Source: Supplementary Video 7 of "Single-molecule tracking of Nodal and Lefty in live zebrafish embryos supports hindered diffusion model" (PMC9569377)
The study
The authors image single fluorescent molecules of the secreted signalling proteins Nodal (Cyclops, Squint) and Lefty (Lefty1, Lefty2) in live early zebrafish embryos with a reflected light-sheet microscope, to examine how they move outside cells.

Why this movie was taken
It gives close-up examples of tracked molecules of the Nodal protein Squint. Embryos were injected with mRNA for HaloTag-fused Squint, labelled with the dye JF549, and with mRNA for memGFP, which marks cell membranes; they were imaged between the 128-cell and sphere stages. There are three columns, apparently three separate examples. Top row: single-molecule signal. Bottom row: the same area in memGFP, averaged over 10 frames, so a still reference image. Cyan lines: boundary of the extracellular region. The dark blue dot appears to mark the tracked molecule's position. Greyscale; 11.7 ms per frame, clock printed in ms, about 1.5 s in total. Scale bar 0.5 µm.

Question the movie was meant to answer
How do individual tracked Squint molecules behave over time within the extracellular region, and where are they relative to the membrane signal?

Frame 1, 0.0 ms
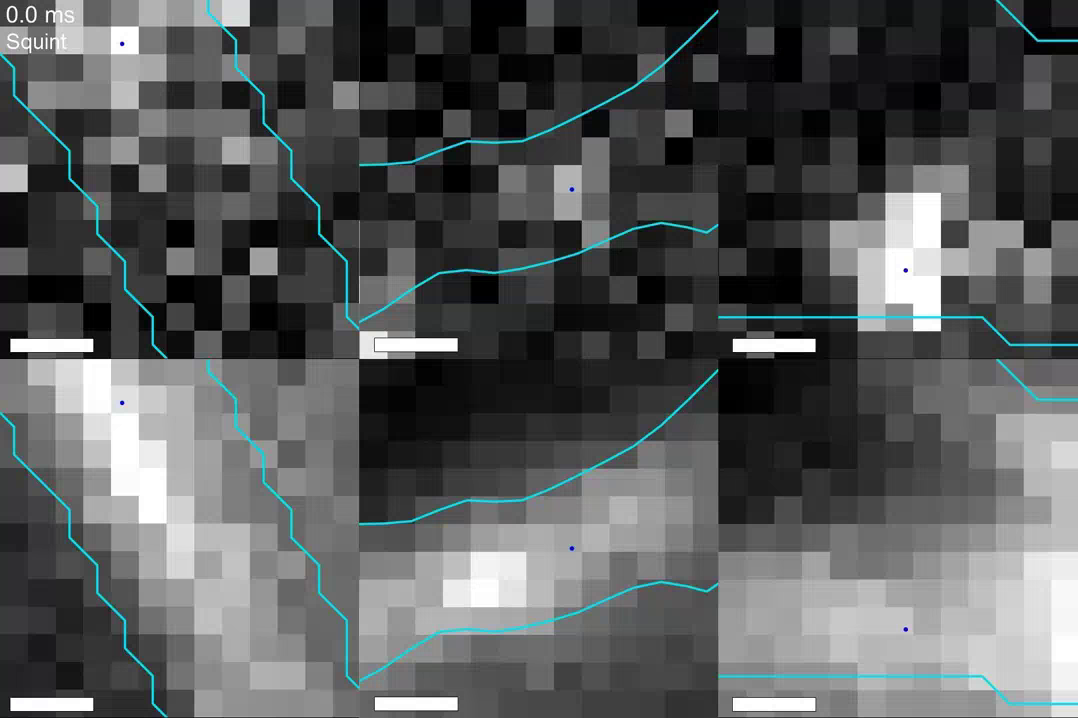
Squint is a Nodal ligand that blastoderm cells secrete into the narrow fluid gaps between them. From other work, it signals by bringing together Activin-type receptors and the co-receptor Oep on neighbouring cells, helping to induce mesendoderm, while Lefty antagonises it. How far it spreads should depend on how it divides its time between diffusing through the gaps and being held by receptors, heparan sulfate proteoglycans or other surface components. Following single JF549-labelled Squint-HaloTag molecules every 11.7 ms can separate these states: a freely diffusing protein would typically cover about a micrometre per frame and smear out, whereas a held one stays a compact spot.

At time zero, each of the three examples has one tracked Squint inside the extracellular region. The first lies beside the strongest memGFP ridge, the second within the membrane band but off its brightest part, and the third on moderate memGFP signal near one boundary. The third molecule is compact and bright, so it is probably moving little during this exposure; the second is barely above background. Their mobility cannot yet be judged from one frame. Because the outlined region includes memGFP signal, and the gap is probably near the resolution limit, overlap with membrane does not by itself show binding.

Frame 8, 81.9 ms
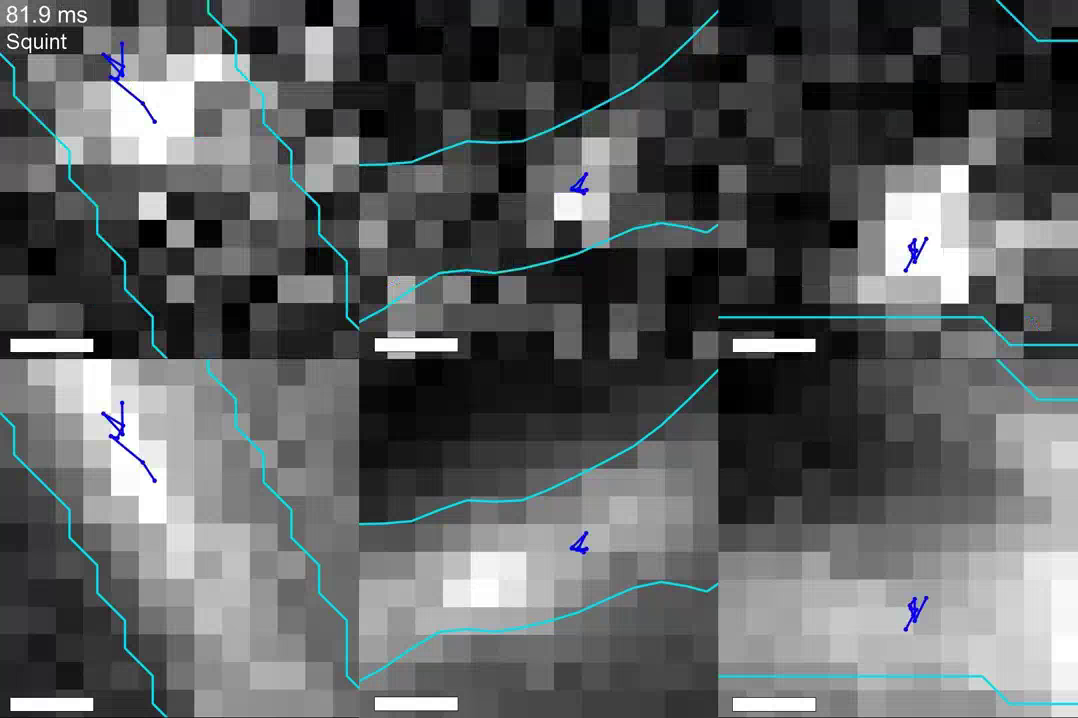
All three Squint molecules stay local for 82 ms, so they behave more like ligand held at or near cell surfaces than ligand diffusing freely through the gap fluid, which should have escaped these small areas within a few frames.

The second and third molecules jitter back and forth, within about 0.15 and 0.25 µm, without net travel. This supports the earlier guess that the third is moving little. Much of the second's jitter could be localisation error, since it is dim and almost fades out at 46.8 ms.

The first molecule is more mobile. It wanders locally until about 58 ms, then takes two steps in the same direction, ending roughly 0.5 µm from its start and roughly following the memGFP ridge. Probably it is attached to a component that drifts within the membrane, or it briefly unbinds and rebinds nearby; two steps cannot separate these from chance. The binding partner is not visible, and tracking itself favours slow molecules.

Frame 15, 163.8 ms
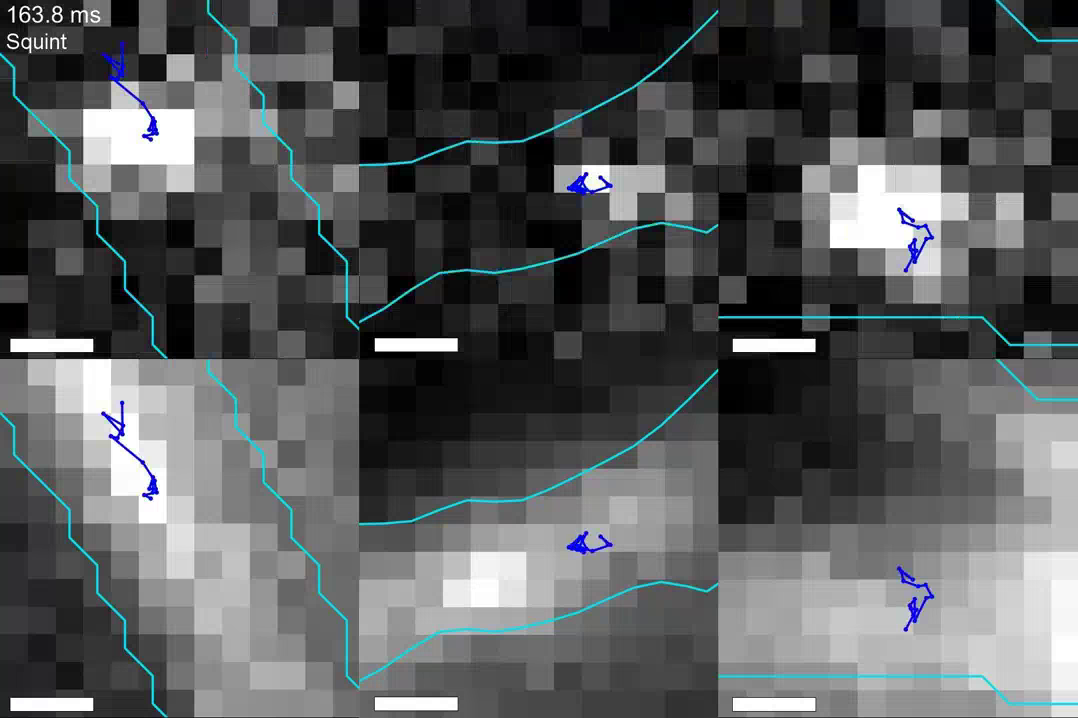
All three Squint molecules are still held locally at 164 ms, well beyond the time freely diffusing ligand would need to leave these small areas, but how tightly they are held varies over time.

The first Squint does not continue its two-step run. It settles and stays within about 0.1 µm for the whole interval, still on the memGFP ridge. This argues against steady drift and fits a short displacement between two confined periods, perhaps by unbinding and rebinding nearby or by a bound receptor or proteoglycan moving between membrane domains.

The second Squint remains clustered until about 129 ms, then shifts roughly 0.15–0.2 µm along the membrane band, away from the brightest memGFP patch, and is still there at 164 ms; its dimness makes that shift tentative.

The third Squint, which I had judged nearly stationary, creeps about 0.2 µm away from the nearby boundary through several small steps, and its spot shifts with it. It is probably tethered to something slowly mobile, though chance wandering could produce the same path.

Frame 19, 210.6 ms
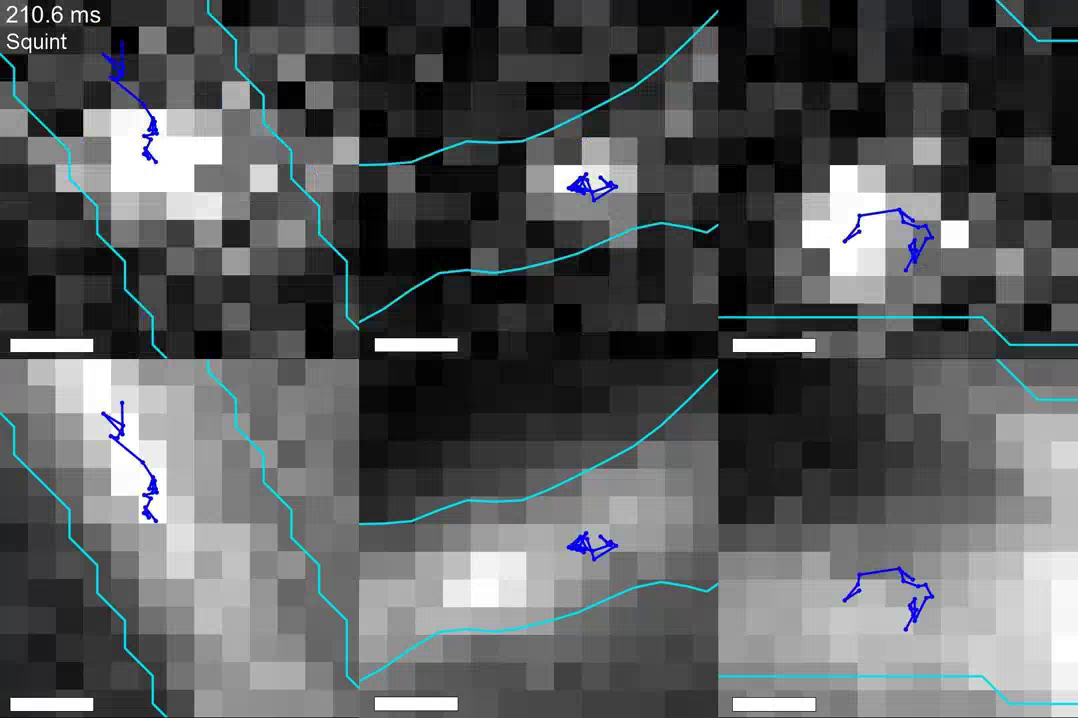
All three Squint molecules remain locally held at 211 ms, and the third shows that holding need not mean immobility. It makes one step of about 0.25 µm between 163.8 and 175.5 ms, larger than its earlier creeping steps. Its spot moves with it, then it turns toward the nearby boundary in shorter steps and partly reverses. That weakens my idea of a slow, steady tether. The step is still well short of typical free diffusion, so Squint may have ridden a laterally diffusing receptor or proteoglycan, or briefly let go and been recaptured; one step cannot decide.

The first Squint shifts another 0.15 µm or so in the direction of its earlier run, reaching the end of the brightest memGFP stretch. I ruled out drift too readily: slow movement along the membrane is again plausible, though chance could also explain it.

The second Squint nearly fades at 187 ms, then returns to its original cluster, which supports local confinement over net travel.

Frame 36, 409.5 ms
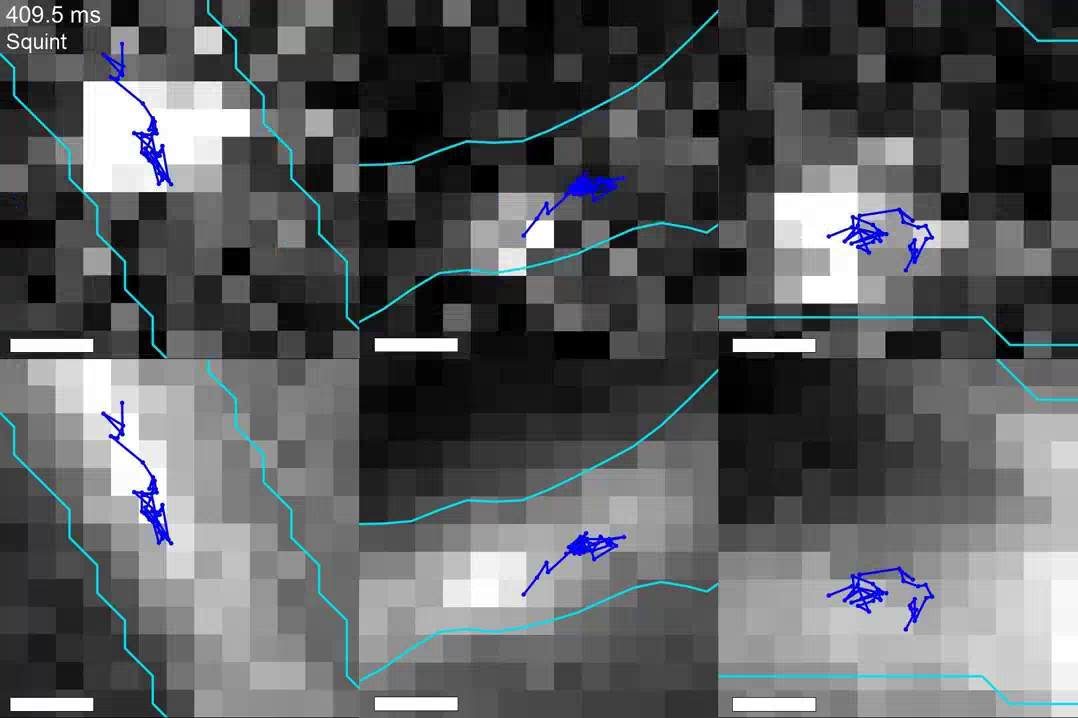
All three Squint molecules remain held near membranes at 410 ms, but the second leaves its long-lived site. It stays clustered within about 0.35 µm until about 363 ms, then moves roughly 0.45 µm in under 50 ms along the membrane band, to the edge of the brightest memGFP patch. More than half of this comes in one step of nearly 0.3 µm at 374 ms, the largest so far in any of the three tracks. Its faint spot moves too, so this is more than localisation error, though dimness leaves the individual steps uncertain. A single large step among small ones could be release with rapid rebinding nearby, but it is still well short of free diffusion, and lateral movement with a mobile receptor or proteoglycan fits as well.

The third Squint does not return to its starting region. It jitters within about 0.35 µm where its large step took it, suggesting transfer between two confined zones.

The first Squint shuttles back and forth over about 0.35 µm, roughly along the ridge. That weakens my revived drift idea and favours local confinement, perhaps to a membrane-bound partner whose movement is restricted.

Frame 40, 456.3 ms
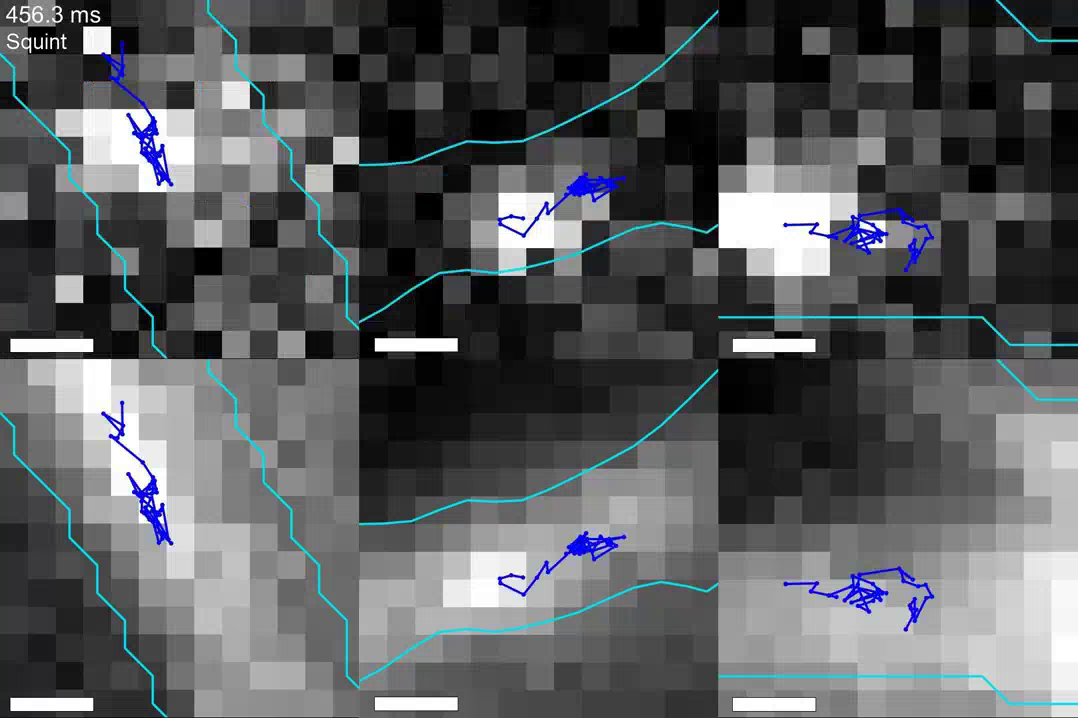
Squint in the second example swaps its directed-looking run for a new local hold. It makes one more short step by 421 ms, then turns and wanders within about 0.15 µm at the edge of the brightest memGFP patch. The spot stays faint and flickering but does not jump away. A run that ends in a fresh pause fits either a mobile carrier slowed by its surroundings or ligand recaptured nearby, so I leaned too firmly toward carrier movement.

The third Squint now leaves the cluster it had occupied since its large step. It moves outward by about 0.1 µm at 433 ms, turns back briefly, then steps roughly 0.2 µm by 456 ms, with its bright spot moving too. It travels roughly parallel to the nearby boundary, so the second confined zone was probably temporary.

The first Squint makes one small excursion along the ridge and otherwise stays in its confined region.

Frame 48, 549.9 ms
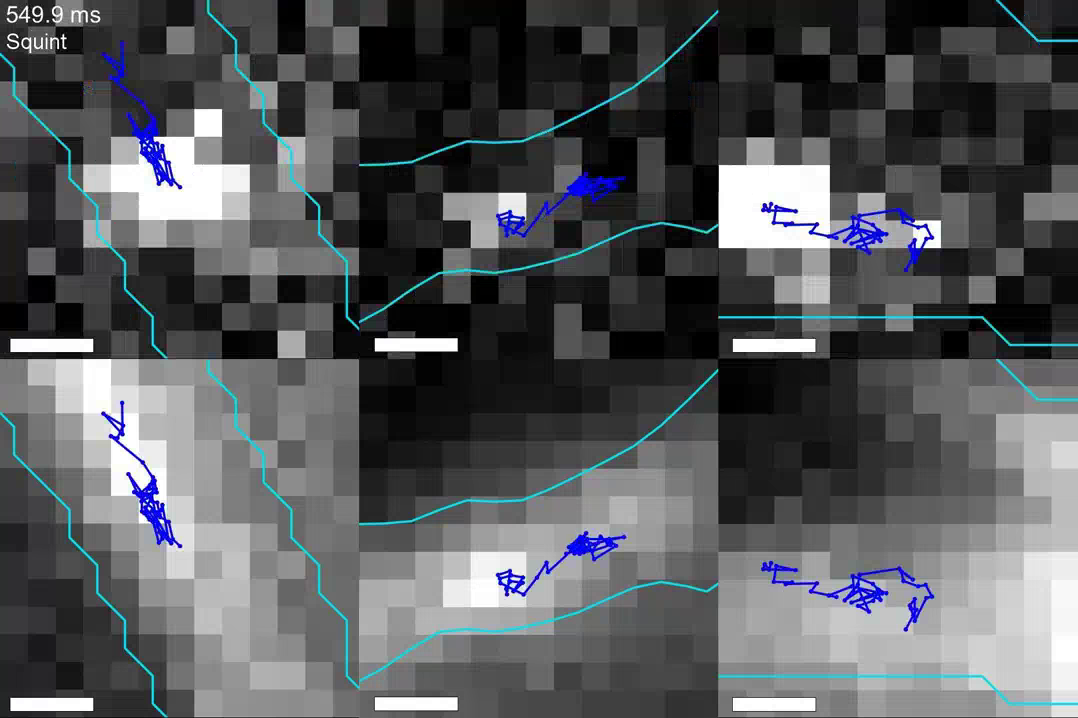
All three Squint molecules are now in local holds, and the third has entered what looks like its third. After its run away from the nearby boundary it slows by 468 ms and moves about 0.1 µm farther from that boundary by 491 ms. It then steps back and forth within roughly 0.2 µm and ends in a tight cluster, its spot still bright. This supports my reading that its second zone was temporary. It has travelled about 0.9 µm in 550 ms, a distance free ligand could cover in a frame or so. Repeated pauses with short relocations fit either a receptor or proteoglycan crossing membrane domains, or brief release and recapture.

The second Squint stays within about 0.15 µm beside the brightest memGFP patch, so its new hold has lasted some 130 ms. Its spot dims markedly after 503 ms, perhaps through defocus or dye blinking, which makes small steps unreliable.

The first Squint reaches the far end of its confined region, with its spot shifting too, but barely exceeds its earlier range.

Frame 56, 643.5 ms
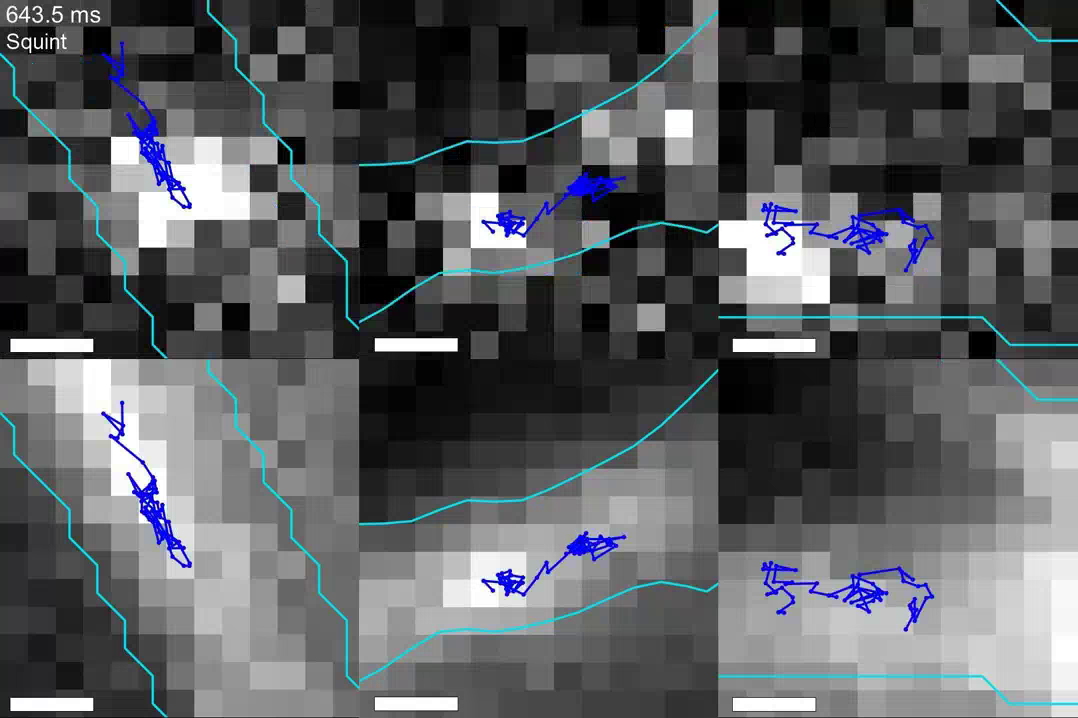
Squint in the third example proves less firmly held than I judged: its third zone is only a brief stop. By 585 ms it has left the tight cluster, and in several short steps it moves roughly 0.3 µm toward the nearby boundary, its bright spot following. With no large jump, this fits lateral movement with a membrane receptor or proteoglycan, though repeated release and recapture remains possible. A diffuse second signal appears deeper in this gap: it is weak at 620 ms, brightest at 632 ms and already fading at 643.5 ms. Rising and falling over three frames makes simple pixel noise unlikely, so it is probably an untracked Squint passing through or just out of focus, moving much faster than the tracked one.

The second Squint keeps its local hold for about 220 ms, widening its range to about 0.25 µm with a late excursion into the brightest memGFP patch. Its spot recovers, so the earlier dimming was temporary.

The first Squint probes about 0.1 µm farther along the ridge at 562 ms, then turns back, which again favours confined shuttling over drift.

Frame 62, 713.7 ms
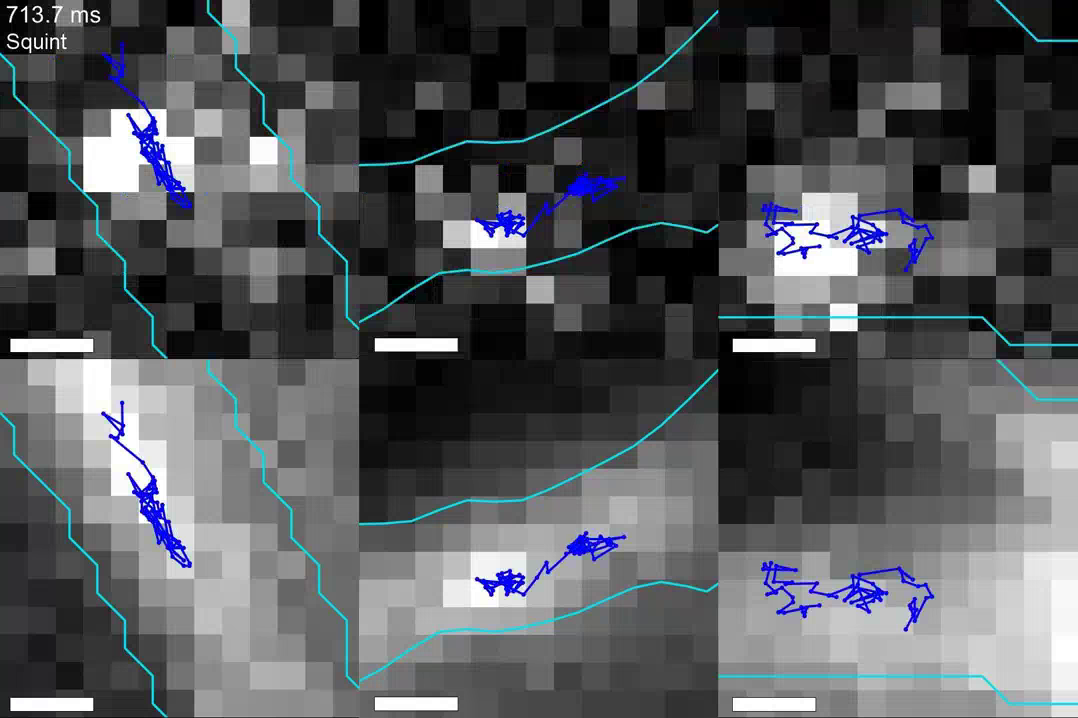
Squint in the third example stops approaching the nearby boundary and doubles back, moving about 0.2 µm roughly parallel to it, toward the side of the gap where its track began. Its bright spot shifts the same way. This reversal makes its earlier outward travel look like undirected wandering rather than transport. Short steps without a large jump still fit a laterally mobile receptor or proteoglycan, although brief release and recapture close by would look similar.

The first Squint reverses too. It lingers near the far end of its range until about 667 ms, then shuttles back along the memGFP ridge by roughly 0.3 µm, spot included. Almost all of its new path overlies the old one, strengthening the case for a confined partner and against steady drift.

The second Squint keeps its hold for about 290 ms. It barely widens its range, reaching slightly farther into the brightest memGFP patch, but this overlap still cannot show which membrane or molecule holds it.

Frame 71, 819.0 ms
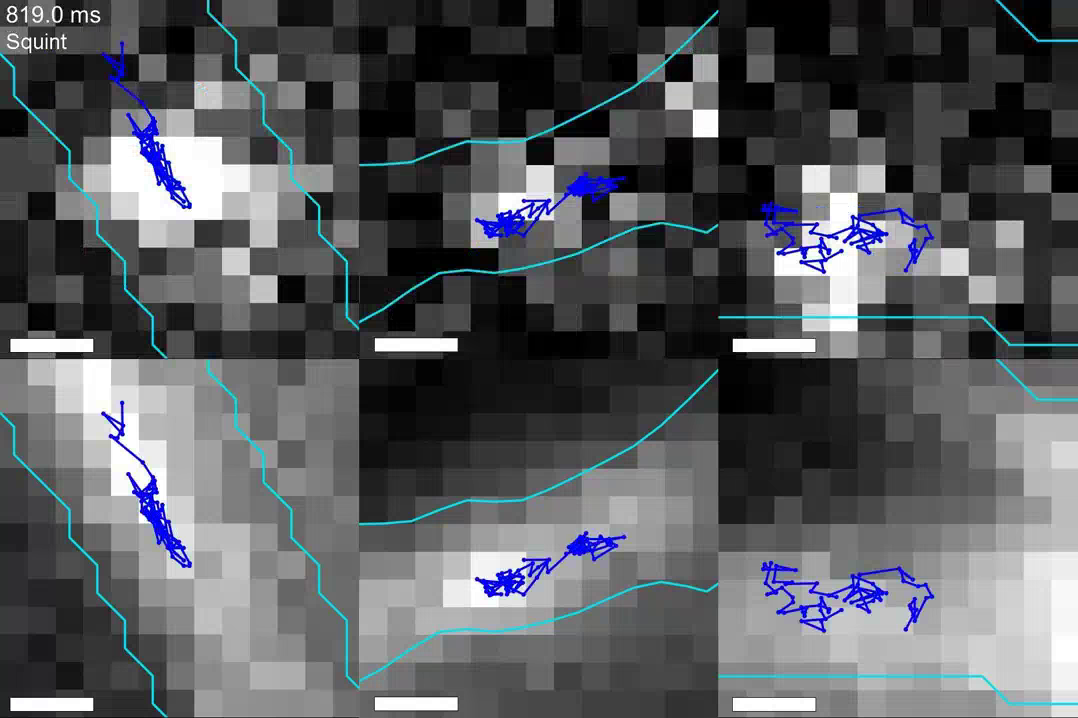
Squint in the second example loosens its long hold. It stays clustered until about 750 ms, so the hold lasted roughly 330 ms. By 772 ms its spot and track have shifted off the cluster along the membrane band, and after a small turn back it ends about 0.25 µm away, toward the site it first occupied. It retraces ground near its earlier run, so that run now looks less like directed transport and more like one leg of wandering along a membrane. Lateral movement with a receptor or proteoglycan remains the simplest reading, though its dim signal and possible brief release keep this tentative.

The third Squint reverses twice. It slips about 0.1–0.15 µm back outward along the boundary by 784 ms, then turns and moves about 0.25 µm toward the side of the gap where its track began, ending closer to its start than it was at 714 ms. Its spot is less compact at 819 ms, perhaps from motion during the exposure or noise. Repeated reversals support undirected, slow mobility.

The first Squint stays within its established path along the memGFP ridge, remaining bright and confined.

